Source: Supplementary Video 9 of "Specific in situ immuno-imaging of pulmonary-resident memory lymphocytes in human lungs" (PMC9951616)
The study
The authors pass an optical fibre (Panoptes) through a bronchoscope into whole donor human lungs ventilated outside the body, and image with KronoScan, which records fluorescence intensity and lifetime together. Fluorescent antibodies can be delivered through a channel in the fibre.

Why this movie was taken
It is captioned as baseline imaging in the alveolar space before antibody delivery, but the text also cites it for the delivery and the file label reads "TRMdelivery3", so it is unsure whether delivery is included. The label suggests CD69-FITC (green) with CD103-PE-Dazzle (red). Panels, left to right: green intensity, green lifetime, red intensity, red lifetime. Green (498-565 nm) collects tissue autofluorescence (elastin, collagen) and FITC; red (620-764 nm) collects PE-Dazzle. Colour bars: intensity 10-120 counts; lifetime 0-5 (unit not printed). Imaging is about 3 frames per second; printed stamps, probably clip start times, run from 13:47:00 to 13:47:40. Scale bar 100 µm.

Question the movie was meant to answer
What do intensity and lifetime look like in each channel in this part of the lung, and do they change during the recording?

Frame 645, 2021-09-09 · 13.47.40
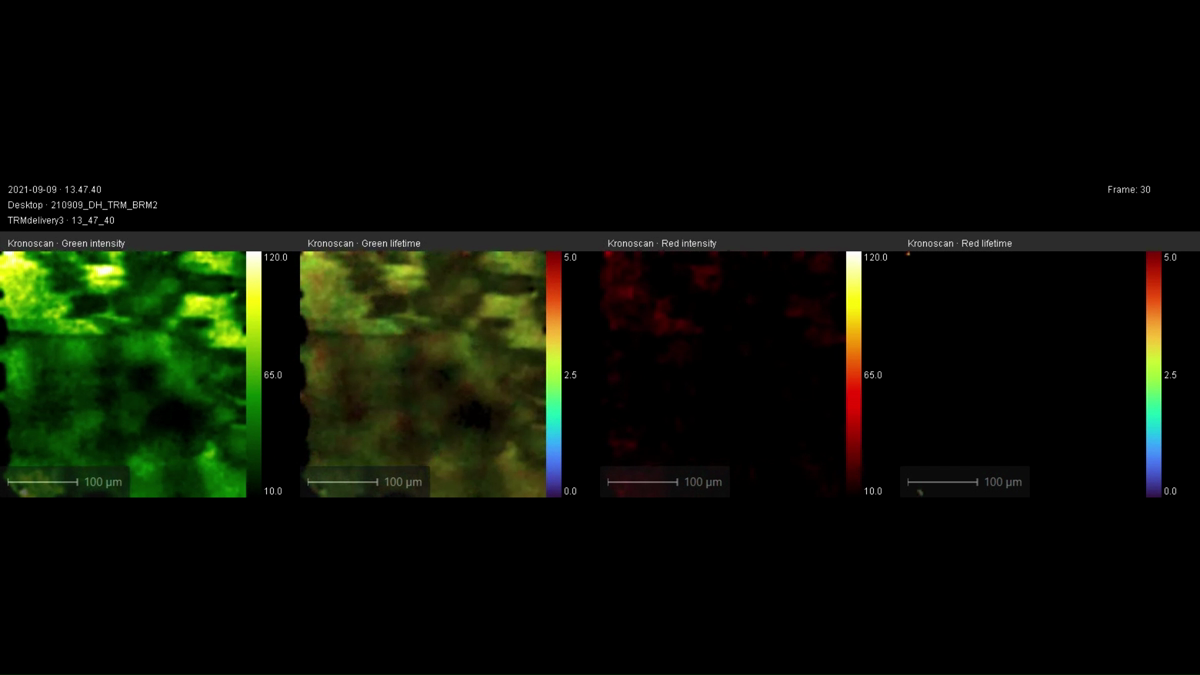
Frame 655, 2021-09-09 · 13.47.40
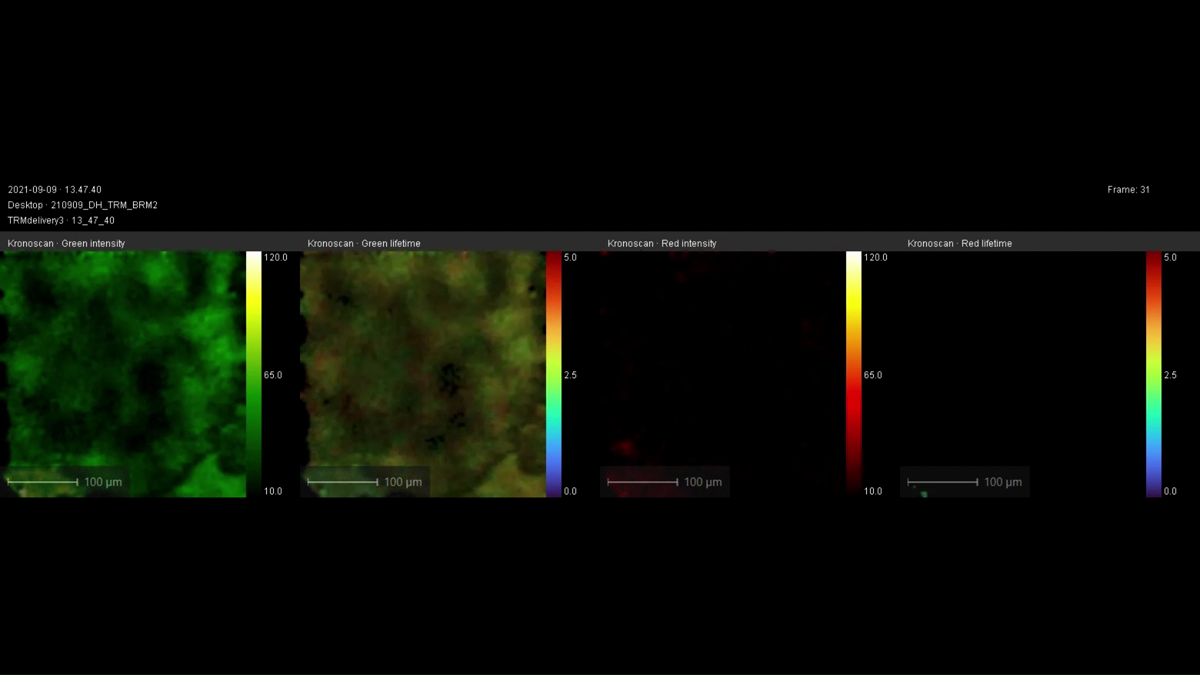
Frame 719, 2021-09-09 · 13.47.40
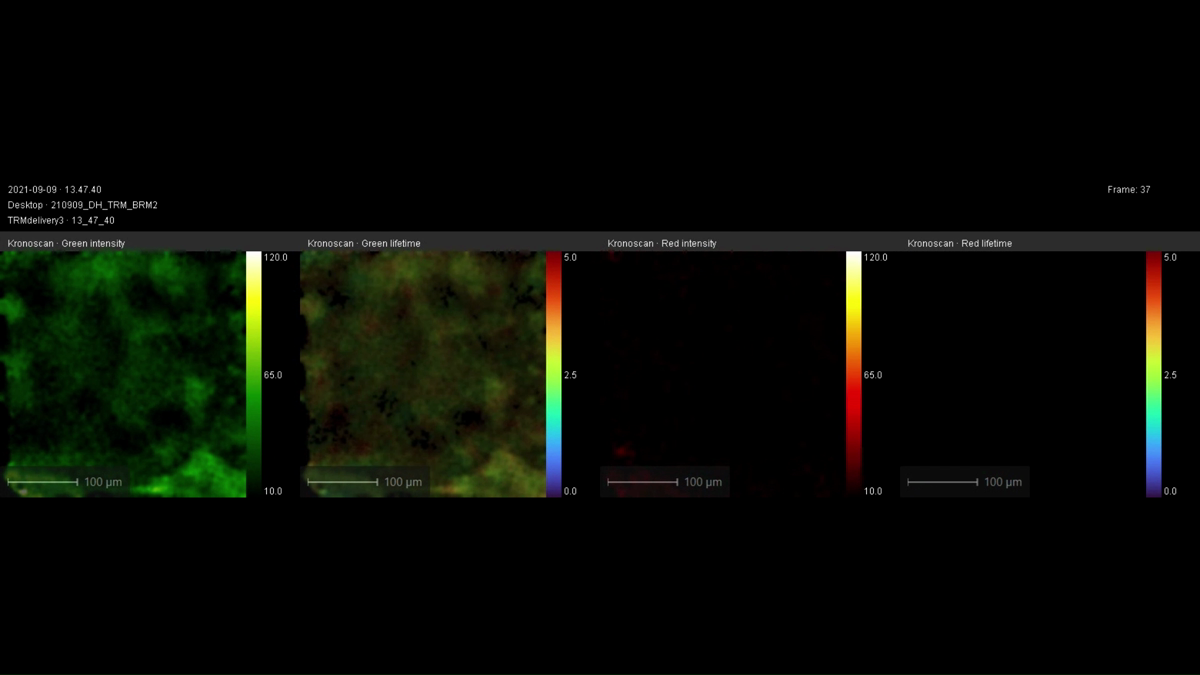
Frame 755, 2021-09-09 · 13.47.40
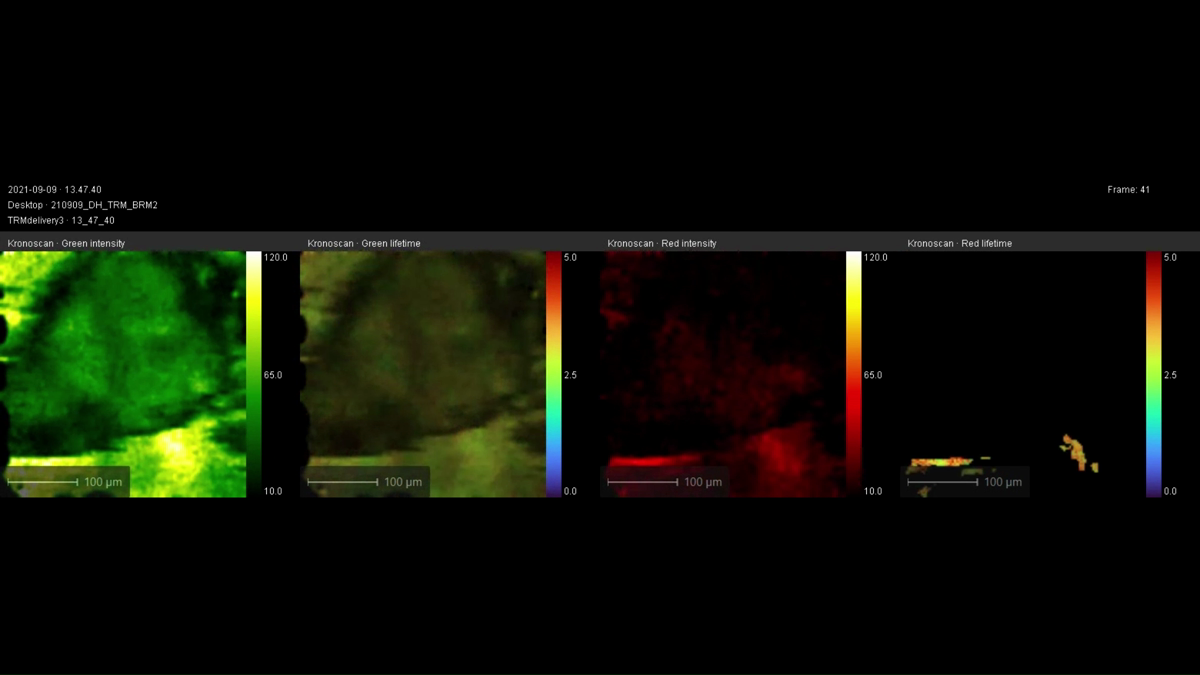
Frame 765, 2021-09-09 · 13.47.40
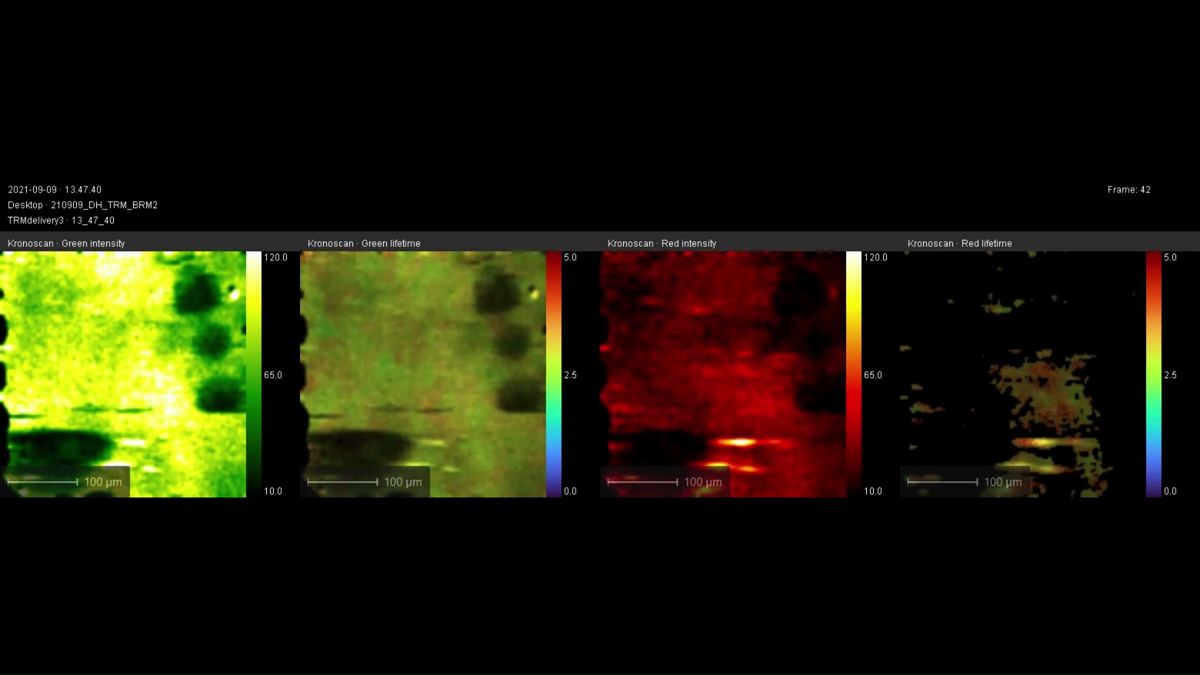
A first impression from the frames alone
The 'baseline' recording probably contains fluid delivery from on-screen frame 29. Seen: septa with almost no red signal give way within a frame or two to haze and a bright flat-edged sheet. A nearly uniform bright layer with smooth, rimmed dark pockets follows, and red signal spreads through the field for the first time. Inference: gas trapped in delivered antibody solution explains the smooth curves, speed and red rise together better than tissue motion. If so, only the first clip and the second up to on-screen 28 are true baseline, and averaging the whole movie would blur the comparison the caption promises. No injection is recorded.

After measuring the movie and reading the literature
"Baseline" lung movie includes the antibody delivery
The recording captioned as lung before antibody is baseline only until about two-thirds through, when bright fluid with dark rounded pockets floods the view, which the paper's own text says is the antibody being delivered.

What cannot be tested comes first: there is no injection log and no dye-free vehicle run, so the exact injection frame and the contents of the dark pockets stay inferred. This is one delivery in one movie.

The movie is captioned as baseline, but its last third is not. Up to on-screen frame 28 of the second clip the view is ordinary alveolar lung, with septa in green and essentially no red. At frame 29 mean green leaves a 14.9 ± 1.3 background, reaching 25 and then 36 counts. It eases, then a stronger pulse takes it to 81 at on-screen 42, when 89% of the field carries red. Green then stays at 33-45.

Is the red just leakage from brighter green? Not in the main pulse: among pixels of equal green brightness (80-100), red averages 11.9 in the first clip and 25.3 in frames 41-44. The first step is weaker evidence: 15.3 from 169 sampled pixels, and no difference at low green. Lung or probe motion could contribute there.

The bright layer surrounds smooth pockets. In frames 765-785, 12 of 12 measured regions were darker than their surroundings in green and 10 of 12 clearly in red, though some are scan streaks. They are not black (24-37 counts), so gas is likely rather than shown. The straight edges follow scan lines and should not be read as fluid shape.

Of five other movies, one, Video 12 after a different antibody delivery, opens with the same sheet and dark pocket. The single undelivered baseline, Video 5, has neither, although its higher display floor would hide weak red.

The source paper settles the cause. Its Results cite this very video for 'an instantaneous and rapid rise in fluorescence intensity counts' that 'confirmed successful delivery of the fluorescent antibody solution'. The reader's inference is right and was known to the authors; the caption is incomplete. Figure 6B shows a baseline frame and is not misled. The supplements add only device and staining details. I withdraw an earlier argument from clip stamps, because frame counts do not match them.

Displayed green lifetime does not flag the fluid: 2.91, like tissue, against about 2.4-2.5 for compact labelled objects in two movies. The authors already propose self-quenching on cells. The nearest other opened study filmed stepwise delivery of a different agent through a similar fibre.

Practical use: take clip 1 and on-screen frames 0-28 of clip 2 as baseline. As biology the finding is ordinary.

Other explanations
(1) Breath, probe movement or contact with brighter tissue, as sole cause: about 3%. For: motion tearing occurs at the same moment; the first step alone could be partly motion, since matched red barely differs at low green. Against: main-pulse red doubles at matched green; Video 5 moves without field-wide red; authors state delivery.
(2) Autofluorescent mucus or secretion: about 2%. Against: red in the fluid, red lifetime median 3.26 near labelled objects in Video 10 (3.50; Video 12 objects 3.75, different antibody), and the text. Injected fluid may push some secretion.
(3) Gain, display or bleed-through: <1%. Colour bars unchanged; matched-green test.
(4) Pockets are unfilled airspace or raised tissue rather than free bubbles: about 25-30%; not separable here because they are not black.

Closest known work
PMC9951616 (source, opened): reports this same event in this same movie. Left over: onset frame, two-step time course, per-channel numbers and pockets, which are descriptive details.
PMC7485201 (opened by passages): 500 µL of a red agent through a delivery/imaging fibre in ventilated human lung, in 5 x 100 µL instalments, filmed throughout with intensity analysed. Same: live filming of delivery. Differs: bacterial probe activation, no lifetime; no 'bubble' passage returned.
PMC11503722 (abstract opening only): nebulised fluorescein in rat lungs; not fibre delivery.

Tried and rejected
Bleed-through as sole red source: rejected for the main pulse. Green lifetime as delivery marker: no useful shift. Timing from printed stamps: dropped. In Video 10 the clip stamped 13:48:59 runs to on-screen 98 and is followed by 13:49:19 frame 0 in much the same field; 98 frames in 20 s does not fit 3 per second, so the stamps cannot be used to date delivery and I withdraw the 79 s interval. Video 5 red compared only qualitatively (floor 20). First compact-object script returned nothing, rewritten. Searches found no published gas pockets at fibre instillation and no free-versus-bound FITC antibody lifetime paper.

